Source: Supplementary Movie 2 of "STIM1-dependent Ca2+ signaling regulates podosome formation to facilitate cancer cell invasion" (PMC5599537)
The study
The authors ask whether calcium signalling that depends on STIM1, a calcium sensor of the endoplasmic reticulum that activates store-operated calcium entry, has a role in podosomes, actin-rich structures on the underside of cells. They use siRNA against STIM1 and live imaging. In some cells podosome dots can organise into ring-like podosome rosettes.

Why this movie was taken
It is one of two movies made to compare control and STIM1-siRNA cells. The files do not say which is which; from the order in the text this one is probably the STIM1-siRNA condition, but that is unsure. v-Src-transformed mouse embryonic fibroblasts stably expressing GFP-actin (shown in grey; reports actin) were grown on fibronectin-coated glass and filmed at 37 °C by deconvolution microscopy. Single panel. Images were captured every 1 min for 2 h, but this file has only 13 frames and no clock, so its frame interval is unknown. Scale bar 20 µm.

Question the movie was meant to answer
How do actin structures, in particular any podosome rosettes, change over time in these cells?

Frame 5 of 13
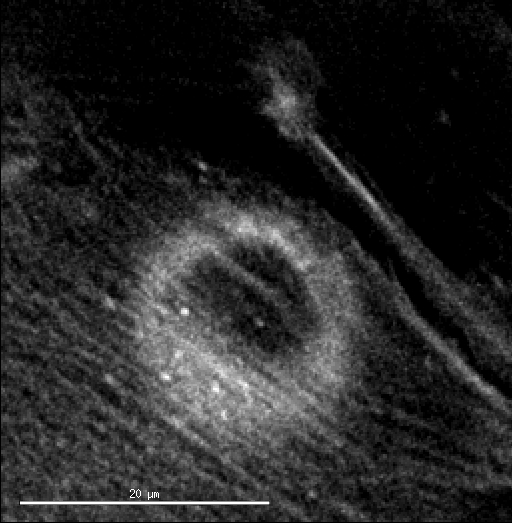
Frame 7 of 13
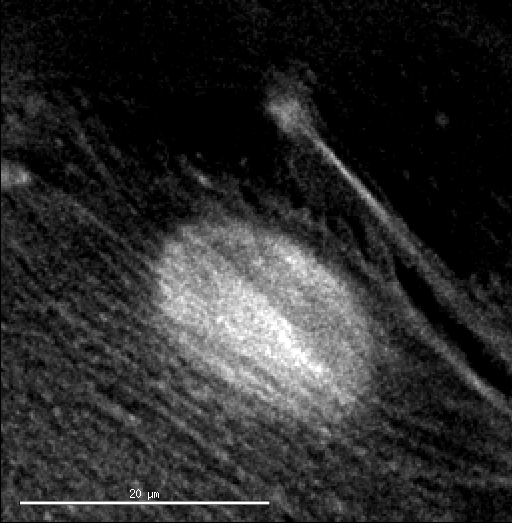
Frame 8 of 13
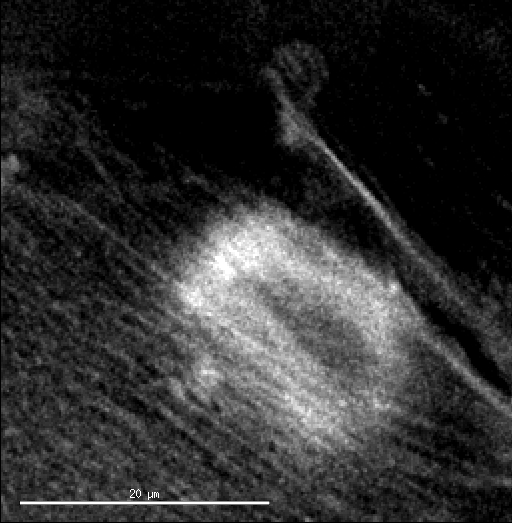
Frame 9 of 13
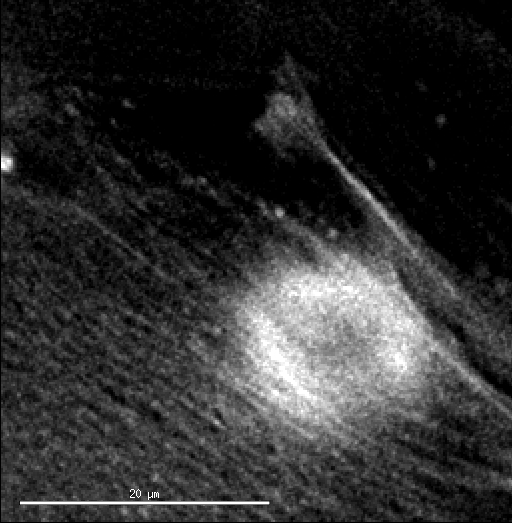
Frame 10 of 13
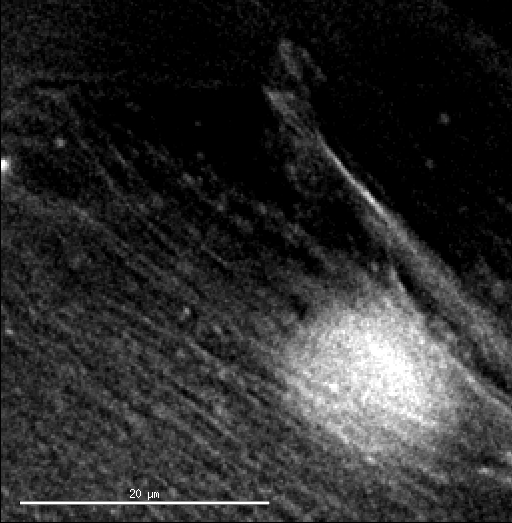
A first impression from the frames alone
The emptiest part of the ring becomes its densest, and the next clearing opens beside it. Seen: the actin-poor core of frames 5-6 lies close to the brightest streak of frame 7. The slot of frame 8 opens not in that streak but in the dimmer strip between it and the margin-side rim. By frame 10 the last partly cleared zone has filled again, and the dense mass is brightest at that zone's margin side. Established: excitable actin networks tend to re-fire first where they have recovered longest, and circular dorsal ruffles can also recur. Inference: this near phase inversion fits local recovery followed by re-ignition better than a rim that simply contracts inward. A plain collapse should be densest where the rims meet, which partly overlaps with this prediction, so the evidence is suggestive. The second clearing is incomplete and the frame interval is unknown, so a true cycle is not shown.

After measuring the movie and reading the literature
A closed actin ring briefly reopens off-centre
In the one ring filmed, the actin-free centre filled in, partly reopened about a minute later slightly to one side, and filled again before vanishing; the filling brought a net gain of visible actin, but nothing shows that the emptiest spots refilled because they had been empty longest.

Two limits come first. At one minute per frame, an inward-moving edge cannot be told from actin arising in place, and no marker or inhibitor test can be run. Everything below rests on one ring, with one comparison ring that did not reopen.

In this cell an actin ring forms, widens, and loses its dark centre between frames 6 and 7. The first reader saw the emptiest part become the densest, a second clearing open beside it, and inferred recovery followed by re-ignition.

The events are seen. The frame-6 core rises from 60 to 185 grey levels. The enclosed dip falls from 0.53 of the ring's mean to zero in frame 7, returns at 0.23 and 0.17 in frames 8 and 9, and vanishes in 10 and 11. Only 2% of the new slot overlaps the bright streak. Background and fibre sharpness are nearly steady, though a change in height of the structure itself is not excluded.

The first reader is right that a rim simply contracting is not enough. The old hole gained 721 units of signal while the rest of the ring lost 110, and both rims stood beside a central crest. The reader's further step, recovery, is not shown. The frame-7 peak is nearer the ring's middle than the old core (1.4 against 3.6 um), and 17% of placements of the core mask are as bright. At equal depth from the edge, dimmer places did not refill more (+0.33 lab, +0.29 co-moving). That positive sign is itself within what rotated patterns give. Uncontrolled inner-zone values are negative, and so are deep co-moving values for frames 9 to 10, though the latter reverse in laboratory coordinates. The data therefore neither show nor exclude recovery.

The other movie's ring fills and fades without reopening. One ring per condition says nothing about STIM1.

Figure 7b shows what looks like this same cell, labelled siSTIM1 #2, with the closed disc at 6' and the reopened ring at 7'. The paper shows the event, calls the stage 'disassembly', and does not mention reopening in passages read. Its correction concerns authorship.

The nearest known result is the reappearing and 'breathing' dorsal ruffles of fibroblasts, with recovery as short as one minute. Whether this ring is a rosette or such a ruffle cannot be told from one channel. What is left as new is a single, incomplete, off-centre reopening: a caution that 'disassembly' here includes a minute when visible actin is still rising.

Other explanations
1. LOCAL RECOVERY AND RE-IGNITION. For: net gain in the hole with little rim loss, central crest between standing rims, reopening, negative co-moving values for 9-10. Against: no negative depth-controlled relation at 6-7; peak nearer ring centre than old core. About 20%.

2. PLAIN CONTRACTION of a conserved rim. For: hole narrows first; brightest near the middle; footprint shrinks 338 to 288 um2 at 6-7. Against: rim loss covers at most 15% of the gain; rims stand; reopening. About 10%.

3. HEIGHT OR FOCUS CHANGE, e.g. a cup bulging into the imaged plane. It could mimic both net gain and dip. Against: fibre sharpness and background nearly steady, though these report the ventral side, not the top of the structure. About 20%.

4. WHOLE-RING TRANSLATION. Explains much of 9-10 (shift 49, 33 px), not 6-7 (16, -10 px). About 5% overall.

IDENTITY (separate question): circular dorsal ruffle or other actin wave rather than podosome rosette, about 50%. For: smooth ring, about 12 min life, stalls by a margin, known to reappear. Against: authors' label, v-Src cells on fibronectin.

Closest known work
NEAREST: PMC4289068 (opened). Fibroblast circular dorsal ruffles reappear at the same position with recovery as short as one minute, 'breathe', and oscillate when stalled at edges. Same: a ring that closes and opens again near a margin within about a minute. Differs: dorsal, repeated. Left as new: one incomplete, off-centre reopening in a v-Src fibroblast ring that its authors call a disassembling podosome rosette.

PMC5481797 (opened): dorsal ruffles reverse 5-10 um from an edge and collapse; unstable and pinned forms. Differs: no reopening of a filled ring in passages read.

PMC5765046 (opened): Src-3T3 rosettes, de novo or by fission, median life 204 min. Differs: far longer life, no reopening in passages read.

PMC4370635 (opened): ventral rosettes expand as waves and vanish in minutes. Differs: no refilling in passages read.

PMC3206032 (opened): ventral adhesive actin waves. Differs: propagating patches.

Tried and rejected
Darkest-20% cores in frames 3, 7 and 9-11 fell at the wrong place, mostly the outer edge; enclosed-dip depth replaced them. The raw -0.30 for 6-7 looked like phase inversion and vanished with depth controlled. My first reading, that a closing rim alone explains the filling, was weakened by the signal budget in a check. The rotation test shows the sign of the partial correlations is not significant. The fixed-line kymograph misses the ring from frame 10. Searches for reopening rosettes found no direct match.

